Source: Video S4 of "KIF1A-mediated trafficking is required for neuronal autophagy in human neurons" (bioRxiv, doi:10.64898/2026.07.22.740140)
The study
The authors use human iPSC-derived cortical-like glutamatergic neurons (KOLF2.1J line, NGN2-induced), wild type or gene-edited to carry an early stop codon in the kinesin-3 motor KIF1A (C92*), and test what KIF1A does in axonal trafficking and autophagy.

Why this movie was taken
It belongs to a set comparing wild-type and C92* null (homozygous) neurons in two parts of the proximal axon: the axon initial segment (AIS, defined as 10-60 µm from the soma) and the region just distal to it, beginning at the 60 µm mark. This one shows a C92* null neuron, 21 days in vitro, distal to the AIS. The neuron expresses mNeon-LAMP1, a fluorescent marker of lysosomes and late endosomes, shown in greyscale (bright = signal). Single panel; spinning disk confocal, 100x objective, 37°C. Text and an arrow mark the anterograde direction (away from the soma), here towards the top of the frame. Recorded at 5 frames per second for 5 min, played at 30 frames per second. No scale bar or clock is visible.

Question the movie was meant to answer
How many LAMP1-positive organelles are in this part of the axon without KIF1A, and do they move, and in which direction?

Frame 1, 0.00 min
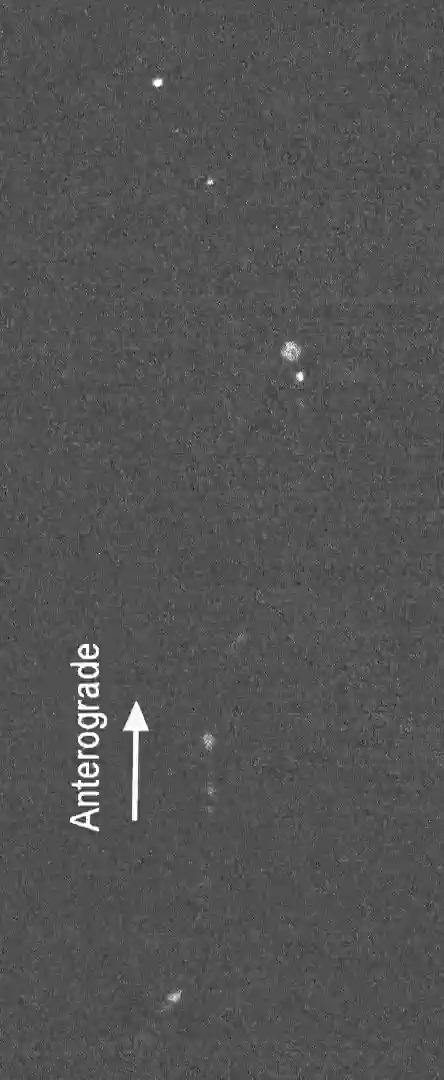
The system is a stretch of proximal axon just beyond the initial segment in a human neuron, where late endosomes and lysosomes travel along microtubules. In axons, microtubules point their plus ends away from the soma, so kinesins carry organelles outward and dynein returns them. From other work, Arl8 and its regulator BORC can couple lysosomal membranes to kinesin-1 and kinesin-3 motors, including KIF1A. This outward supply is thought to provide degradative capacity for autophagosomes, which mature by fusing with late endosomes and lysosomes as they head back to the soma. The C92* neuron lacks KIF1A, so the recording tests whether LAMP1 organelles still get past the initial segment, and whether the remaining motors move them.

At the start, this axon holds few LAMP1 organelles, roughly eight, separated by long empty stretches. They differ: compact bright puncta lie distally, a larger, mottled body sits beside a small bright one mid-segment, and fainter or elongated organelles lie nearer the soma. The larger body could be a swollen lysosome, an amphisome or a cluster; LAMP1 alone cannot distinguish these or show degradative activity. The shaft is unlabelled, so only the organelles hint at its course. Sparse cargo would fit reduced delivery, but that needs the wild-type comparison, and one frame cannot show direction.

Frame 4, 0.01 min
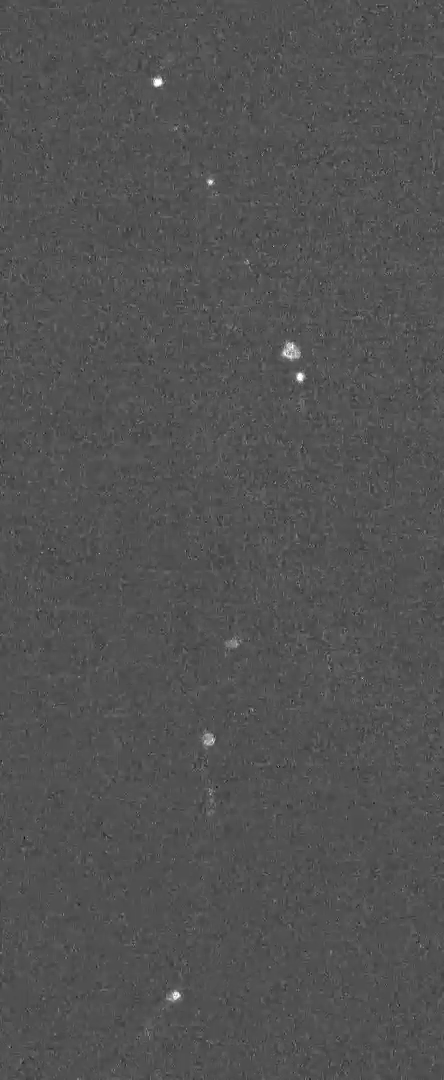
Over this roughly half-second most LAMP1 organelles stay where they were: the distal puncta, the large mottled body with its bright neighbour, the round mid-axon organelle and the one nearest the soma all hold position. Half a second is long enough for a motor-driven organelle to shift visibly, since fast axonal transport commonly runs near 1 µm/s in other work, but too short to tell a brief pause from a lasting stop.

The possible exception is the dim organelle just distal to the round one. It goes from a faint diagonal smear to a more compact spot slightly closer to the soma, while its neighbours stay fixed, so stage drift is unlikely. Dynein could be pulling it inward, but the step is small and the signal weak, so its direction needs later frames. The faint pair on the soma side of the round organelle now looks like one short streak, perhaps thin tubules or small vesicles, though noise could also blur them together.

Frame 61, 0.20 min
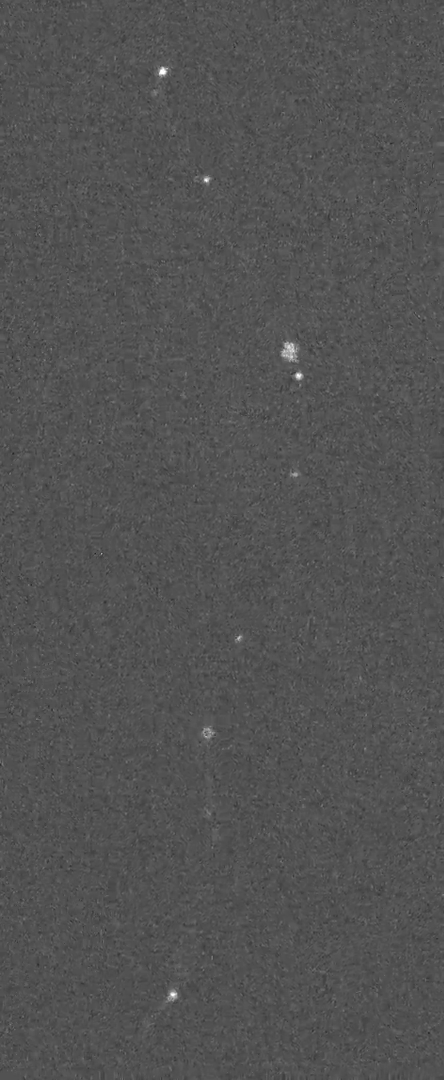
Most LAMP1 organelles in this stretch remain tethered or paused for about 11 seconds: the large mottled body, its bright neighbour and the second distal punctum only jiggle. The large body stays put, so the small movements around it are not simple drift.

Against this quiet background, a faint carrier probably runs toward the soma. It appears on the soma side of the round organelle and takes four successive inward positions within about 2 seconds before fading short of the most proximal organelle. This fits dynein pulling a small late endosome or lysosome home. A second small body closes on the most distal punctum from its far side; that punctum then edges anterograde, and in the last seconds a faint body lies on its soma side. The small body may have passed it inward, or the punctum may have divided.

The dim organelle just distal to the round one wavers back and forth without net travel, so the earlier hint of dynein-driven inward movement of that organelle is not supported. Weak LAMP1 signal some way to the soma side of the large pair sharpens into a small organelle after about 5 seconds and then holds, so it was probably parked there and dim from the start.

The round organelle now looks ring-like, as expected for LAMP1 in a limiting membrane.

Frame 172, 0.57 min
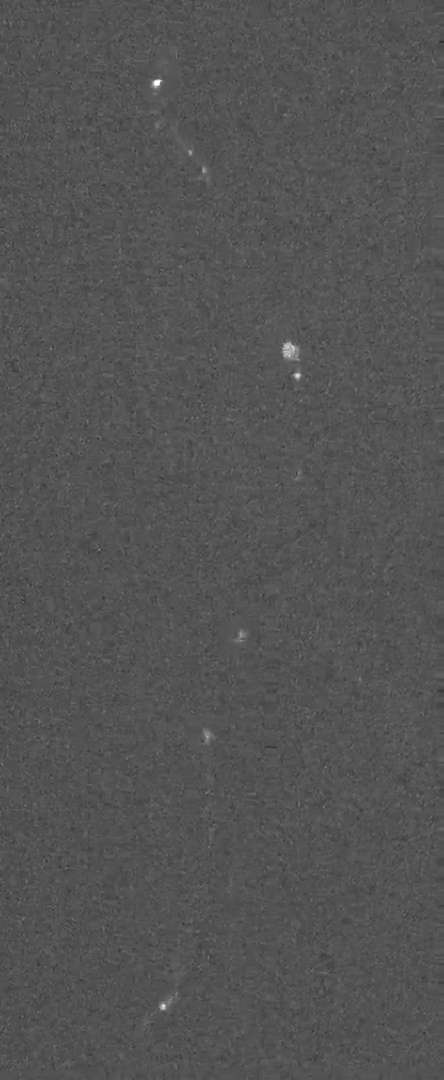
A small LAMP1 carrier runs retrograde between the two most distal puncta, the clearest inward movement in these 22 seconds. It leaves the soma side of the most distal punctum, takes successive positions toward the second punctum and reaches it within about 8 seconds, where the second punctum loses its compact form. This fits dynein delivering a small late endosome or lysosome to a parked one. The string of beads along its path is mostly earlier positions held over by video compression, so it is not good evidence for a tubule breaking up. In the last few seconds another small body follows the same path inward, leaving two spots joined by a faint strand; contact is likely, but fusion cannot be told from overlap.

The most distal punctum advances, pauses for several seconds, then turns back within a few seconds and ends closer to the soma than it began. The most proximal organelle does much the same, stretching along the axon as it turns. The large body and its bright neighbour hold still, so these are real reversals, consistent with dynein competing against remaining plus-end motors such as kinesin-1.

The round organelle stays in place but loses its ring, perhaps by shifting focus, while the dim one beside it still only wavers.

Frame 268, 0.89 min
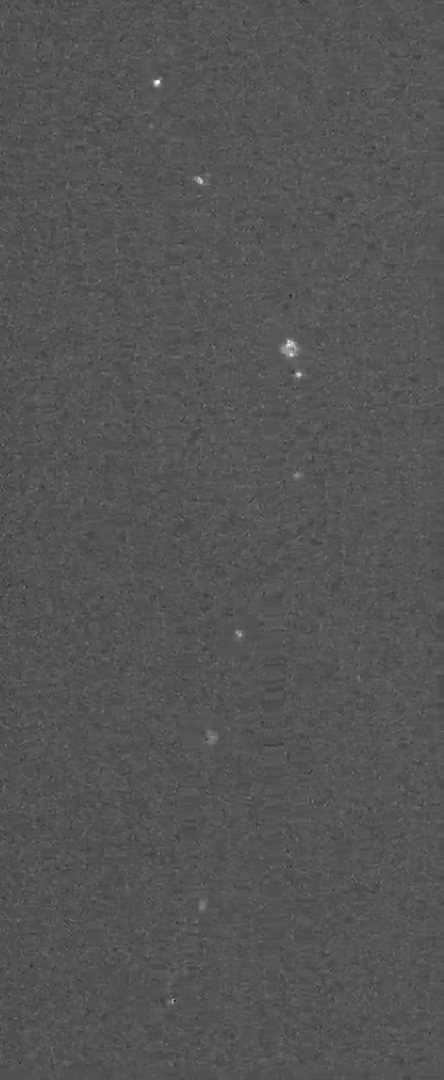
A small LAMP1 carrier begins an anterograde run in the soma-side half at the end of these 19 seconds. It comes into view distal to the most proximal organelle and steps farther out between two views only 0.6 seconds apart. A plus-end motor other than KIF1A, perhaps kinesin-1, could drive it. The most proximal organelle had first stretched, faded and slipped toward the soma, then returned within about 4 seconds as a compact punctum at almost the same place. It is dimmer by the end, so the carrier could be a fragment of it or a separate organelle that came past.

Distally, LAMP1 membrane gathers into one organelle. A small body moves inward along the path of the earlier carrier and joins the second distal punctum about 4 seconds into the interval. The resulting spot edges slightly toward the soma and then holds. This fits a small organelle drawn in by dynein and docking or fusing, but two overlapping organelles would look the same.

The other organelles stay nearly in place. The round one looks hollow again, supporting a focus shift as the cause of its earlier lost ring.

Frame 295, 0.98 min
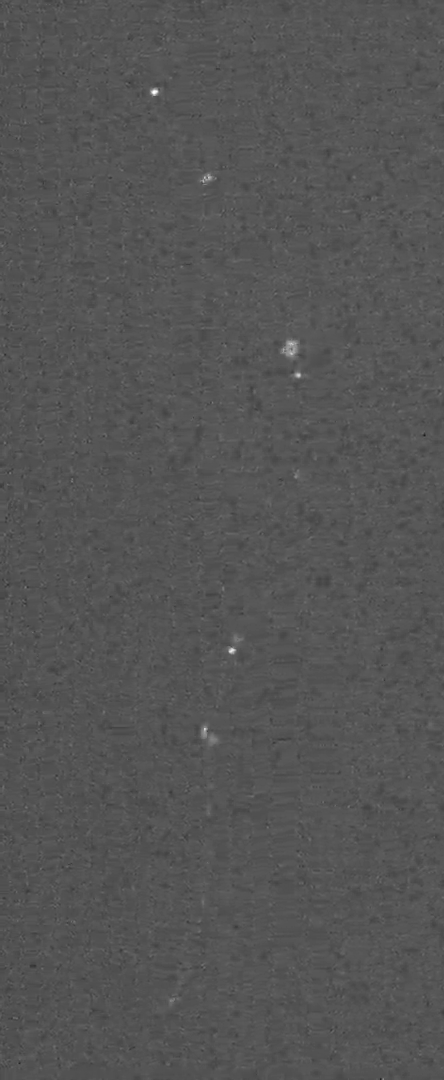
The LAMP1 carrier that set out from beside the most proximal organelle probably travels anterograde through the whole soma-side half over these 5 seconds. It steps outward for about a second, halts for about 2 seconds, then faint signal is seen at successively more distal places. In the last view a bright short element lies just past the round organelle. The order and timing fit one carrier running, pausing and running again, although it is dim after the pause and its identity is inferred. Another plus-end motor, perhaps kinesin-1, could therefore be acting without KIF1A. The element beside the round organelle suggests docking or a close pass, without evidence of fusion.

The dim organelle first brightens, then stretches toward the soma and separates into a bright compact punctum on its soma side and a dim body left behind. This looks like a short dynein-driven step by a small organelle that had been overlapping it, or a division.

Distally, the end punctum shifts slightly toward the soma and stops, and the second reorients with little travel. The large body and its neighbour stay anchored.

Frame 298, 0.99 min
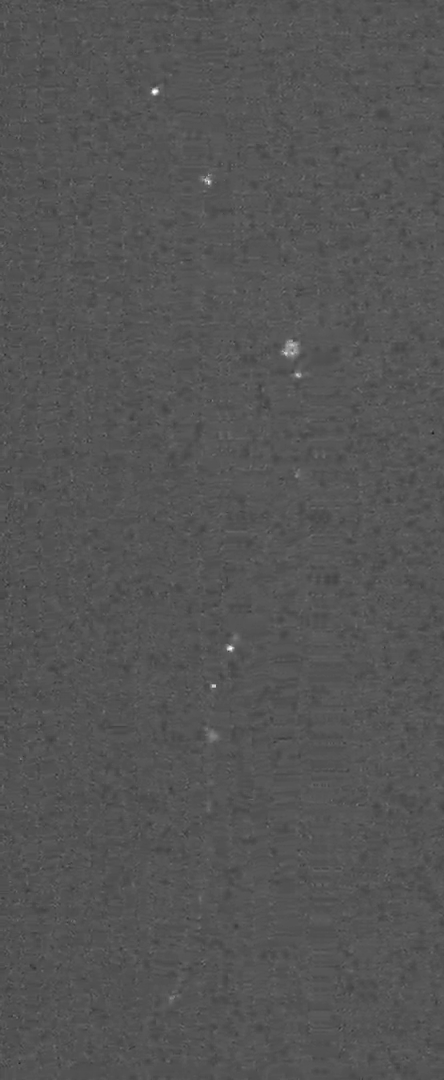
A small LAMP1 carrier appears to be running anterograde away from the round organelle, in well under a second. The bright short element that lay against the round organelle is gone, leaving only that organelle's dim body, and a compact punctum now sits roughly halfway to the next organelle on the distal side. This favours a close pass over docking in the previous note.

If they are the same carrier, its jump is far larger than the jiggle of its neighbours, as expected for a motor-driven step along a microtubule. Without KIF1A, the likely drivers are kinesin-1 or a related kinesin-3 such as KIF1B, both linked to lysosome transport in other work. A retrograde carrier crossing the gap as the first element left focus would look similar, so the next position matters.

The bright punctum beside the dim organelle stays put, so it is not the source by simple displacement. The distal organelles and the large body hold position.

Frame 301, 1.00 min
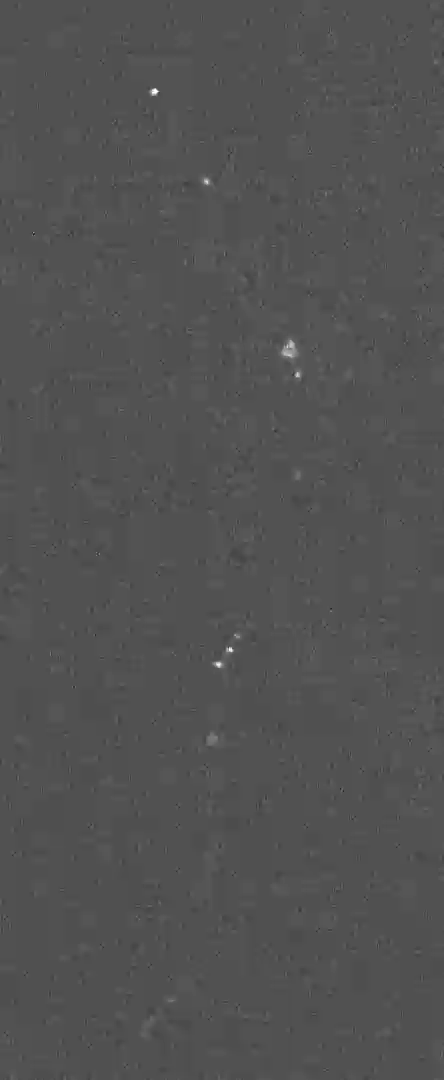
The small LAMP1 carrier is still running anterograde: the punctum that lay midway across the gap has moved on along the same line and now sits just on the soma side of the bright punctum beside the dim organelle. Three positions in sequence, while the round organelle and bright punctum barely shift, make the retrograde alternative in the last note unlikely. A plus-end motor other than KIF1A is therefore probably driving it, with kinesin-1 or KIF1B as candidates, so losing KIF1A does not abolish outward movement here. The latest step is shorter, perhaps because the carrier is slowing near stationary organelles, but the exact interval is too coarse to be sure.

The carrier, bright punctum and dim organelle remain three separate bodies, so there is no sign of fusion.

Nearer the soma, faint LAMP1 signal now curves away from the soma side of the most proximal organelle, possibly a thin tubule or an arriving carrier. The distal organelles remain essentially in place.

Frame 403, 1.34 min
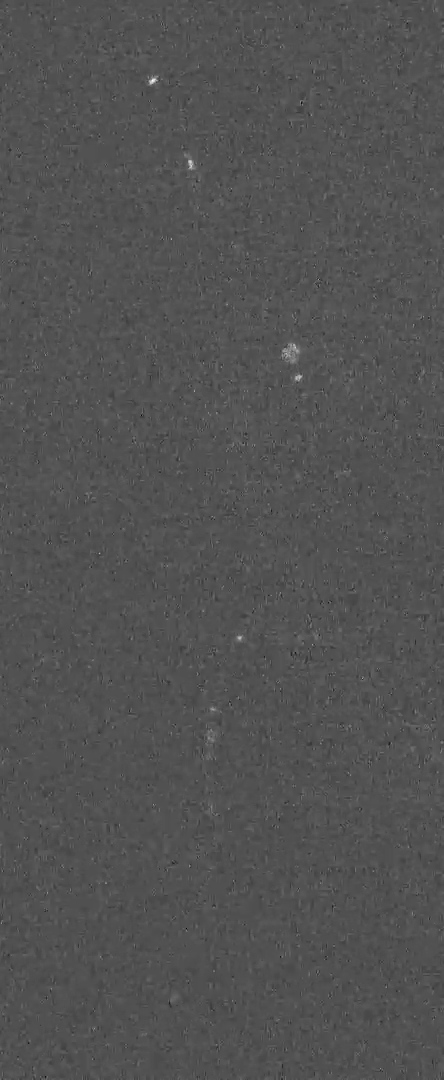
LAMP1 carriers move in both directions here. Two small ones clear the cluster around the dim organelle: one bright punctum is left after about 4 seconds, and by 7 seconds only the dim body remains. About 2 seconds later a bright carrier appears on the soma side of the large body's neighbour, then lies between neighbour and body for roughly 5 seconds. When it goes, a faint spot shows briefly just beyond the body, which favours onward anterograde passage over fusion; the body itself does not brighten. It may be one of the carriers that left the cluster, but the stretch between was not followed. A motor other than KIF1A must drive this run.

Later, a small punctum separates from the dim organelle and runs retrograde, reaching the distal side of the round organelle within about 2 seconds and stopping there. The dim body stays behind. This is a clear inward run, presumably on dynein, and it is as fast as the outward ones.

The second distal punctum splits: a brighter part advances anterograde while a faint part drifts toward the soma. The most distal punctum holds nearly in place.

Fainter beads on the soma side of the round organelle at the end are of unknown direction.

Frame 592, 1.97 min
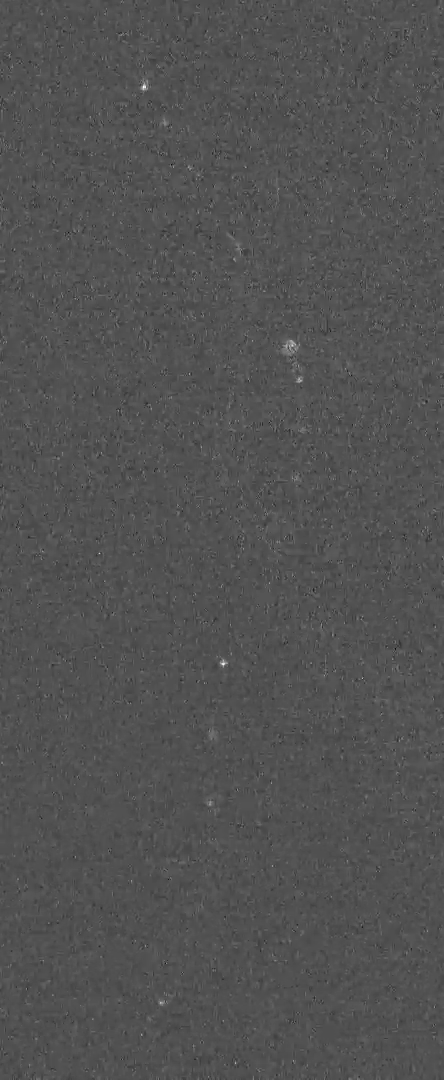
Outward traffic of small LAMP1 carriers now becomes obvious without KIF1A. One carrier enters from the soma side about 3 seconds in, pauses for about 4 seconds partway, then runs on to the round organelle and stops beside the small punctum parked there. About 5 seconds later a carrier leaves that spot anterograde, either the same one or the parked punctum. A second carrier enters some 29 seconds in and runs through nearly the whole soma-side half in about 7 seconds, passing the round organelle before slowing where the dim organelle used to be. A third small one emerges on the soma side of the large body's neighbour and heads toward it. Kinesin-1 or another kinesin-3 could drive these runs. A slower, compact organelle also creeps outward from the soma end.

The dim organelle stretches toward the soma and is gone after about 13 seconds, and the original most proximal organelle fades away. Carriers also vanish just beyond this point and reappear nearer the large body, so the axon probably leaves the focal plane in between.

Distally, a small carrier runs from the second punctum toward the most distal one, while the second punctum wavers and dims. The large body, its neighbour, the faint organelle on their soma side and the round organelle hold position, so motility is concentrated in small carriers.

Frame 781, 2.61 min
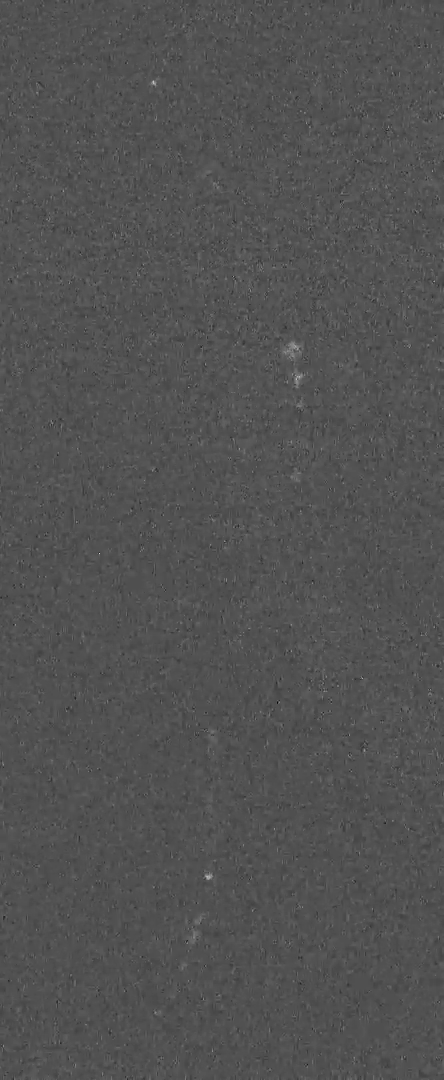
LAMP1 membrane collects in the soma-side stretch while small carriers keep running outward. The compact organelle that had been creeping out advances for another 6 seconds and parks, and a brighter elongated one then appears beside it. With further beads they form a chain, which suggests continuing entry from the initial segment without KIF1A. Farther out, one punctum drifts back toward the soma, is joined by another, then advances to its former place and stops. That return hints at a local pausing site, but it may be a single organelle moving to and fro.

The carrier already past the mid-axon gap reaches the soma side of the large body's neighbour and rests there for about 4 seconds. A dimmer punctum then holds just on the soma side, so contact was brief and fusion is not evident. The bright punctum near the gap leaves anterograde at the start, and about 28 seconds later another small carrier crosses from the pausing site past the round organelle in about 3 seconds.

Distally, a carrier runs from the second punctum outward to the most distal one, and a faint body then moves inward the other way: kinesin- and dynein-driven runs on the same stretch within a few seconds. Part of the second punctum creeps retrograde and dims. The large body, its neighbour and the round organelle hold position.

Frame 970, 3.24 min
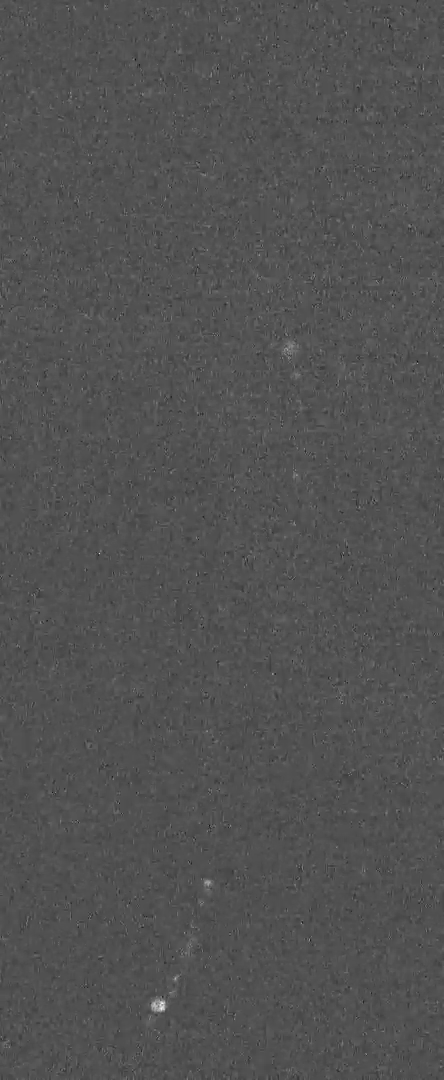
LAMP1 membrane keeps entering from the soma end, so supply from the initial segment continues without KIF1A. Bright streaks and patches gather there from about 10 seconds on. About 30 seconds in, a large, compact organelle appears at the soma edge and advances over roughly 5 seconds to a position slightly farther out, where it stops. This is a larger late endosome or lysosome carried in anterograde, presumably on another kinesin.

Small carriers also pass onward. One crosses the distal stretch outward within about 3 seconds, past the site of the second punctum toward the most distal one. Another runs from beyond the pausing site past the round organelle in about 3 seconds and is then lost where the axon dips from focus. Both are followed through several positions, so their direction is clear.

The punctum at the pausing site stays put for all 38 seconds, wavering only slightly, while beads and streaks persist behind it. This strengthens the idea of a local pausing site, though tethering would look the same. Small puncta beside the large body's neighbour shift without a sustained run. The large body, the most distal punctum and the round organelle hold position but grow dim together, so bleaching or focus, rather than departure, explains their fading.

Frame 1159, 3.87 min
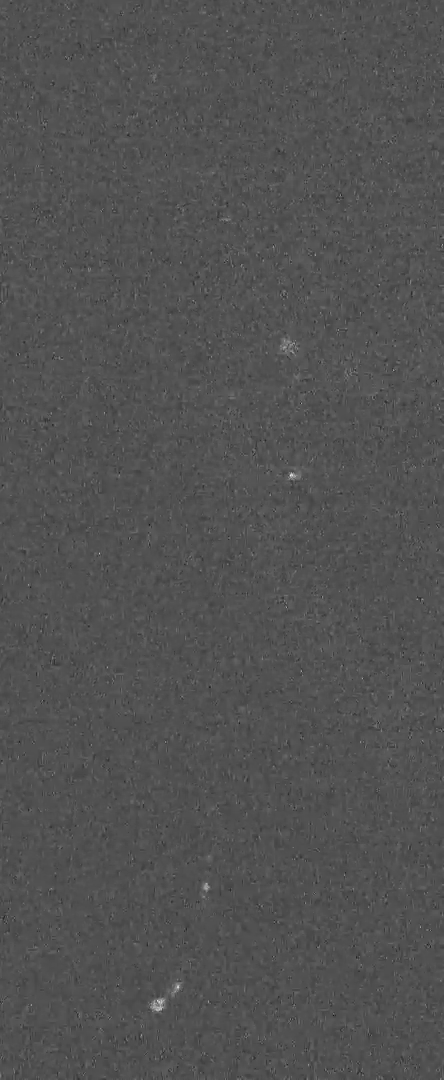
Small LAMP1 carriers continue past the supposed pausing site, which is therefore not an absolute barrier. One appears beyond it about 18 seconds in, pauses partway for several seconds, then runs anterograde past the round organelle in about 2 seconds. It parks for about 4 seconds near the edge of the stretch that lies out of focus and is then lost. A fainter carrier had made a similar outward run about 10 seconds earlier. Another plus-end motor must drive this traffic without KIF1A. The punctum at the pausing site itself only shifts back and forth.

The beads behind that punctum thin out, so onward movement may outpace supply, or carriers have merged or left focus. The large organelle near the soma slips back toward the soma for a few seconds, then returns. It sometimes looks hollow, favouring one membrane-bound late endosome or lysosome over a cluster. A bright punctum settles against its distal side and remains separate, suggesting tethering without fusion.

The large mottled body stays put. On its soma side, a faint stationary organelle brightens at the end, perhaps because a carrier joined it. Distally, brief faint carriers step outward toward the dim but still present most distal punctum, and a small punctum parks partway between it and the large body for the last 8 seconds.

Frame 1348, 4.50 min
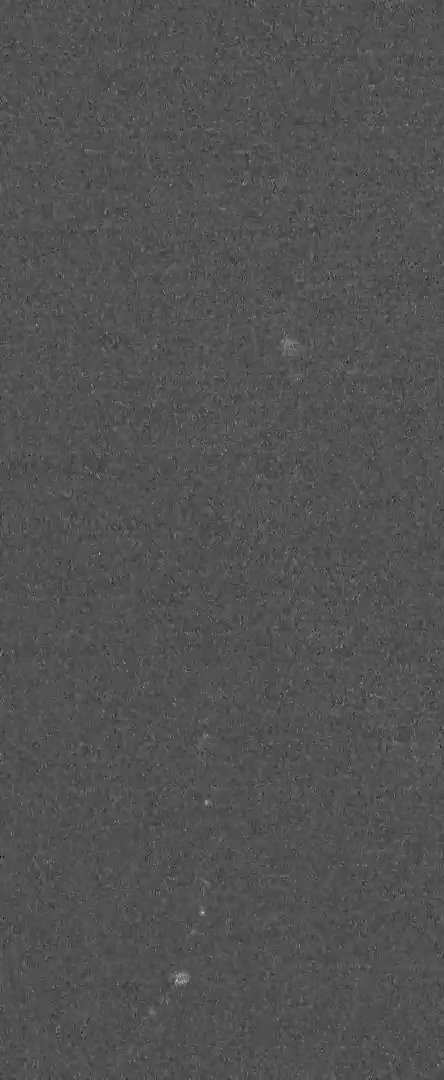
The large organelle near the soma has begun to advance: after holding its place for most of this interval, it shifts anterograde over the last 8 to 10 seconds, ending visibly farther out. The mottled body stays put, so this is not drift. A larger late endosome or lysosome can therefore be moved outward here without KIF1A, probably by kinesin-1 or another kinesin-3. The material that had settled against it left much earlier and moved outward to the pausing site.

There, LAMP1 membrane spreads into a chain of beads, compacts for several seconds, then separates again, so it was probably a transient cluster rather than a fusion. A small carrier leaves it anterograde and stops at the dim round organelle, which looks brighter from then on; a later spot appears behind, again consistent with leakage past the site.

Distal to the mottled body, a carrier comes into view about 11 seconds in and works outward for some 17 seconds, with pauses and one short reversal, to beyond the place of the most distal punctum. It may be a punctum seen earlier against the body's neighbour, but the link was not followed.

Later a small punctum leaves the mottled body and moves retrograde past its neighbour, slowing over about 7 seconds. Dynein-driven movement therefore persists here, though it is shorter than the outward runs. The faint organelle farther to the soma side stays in place.

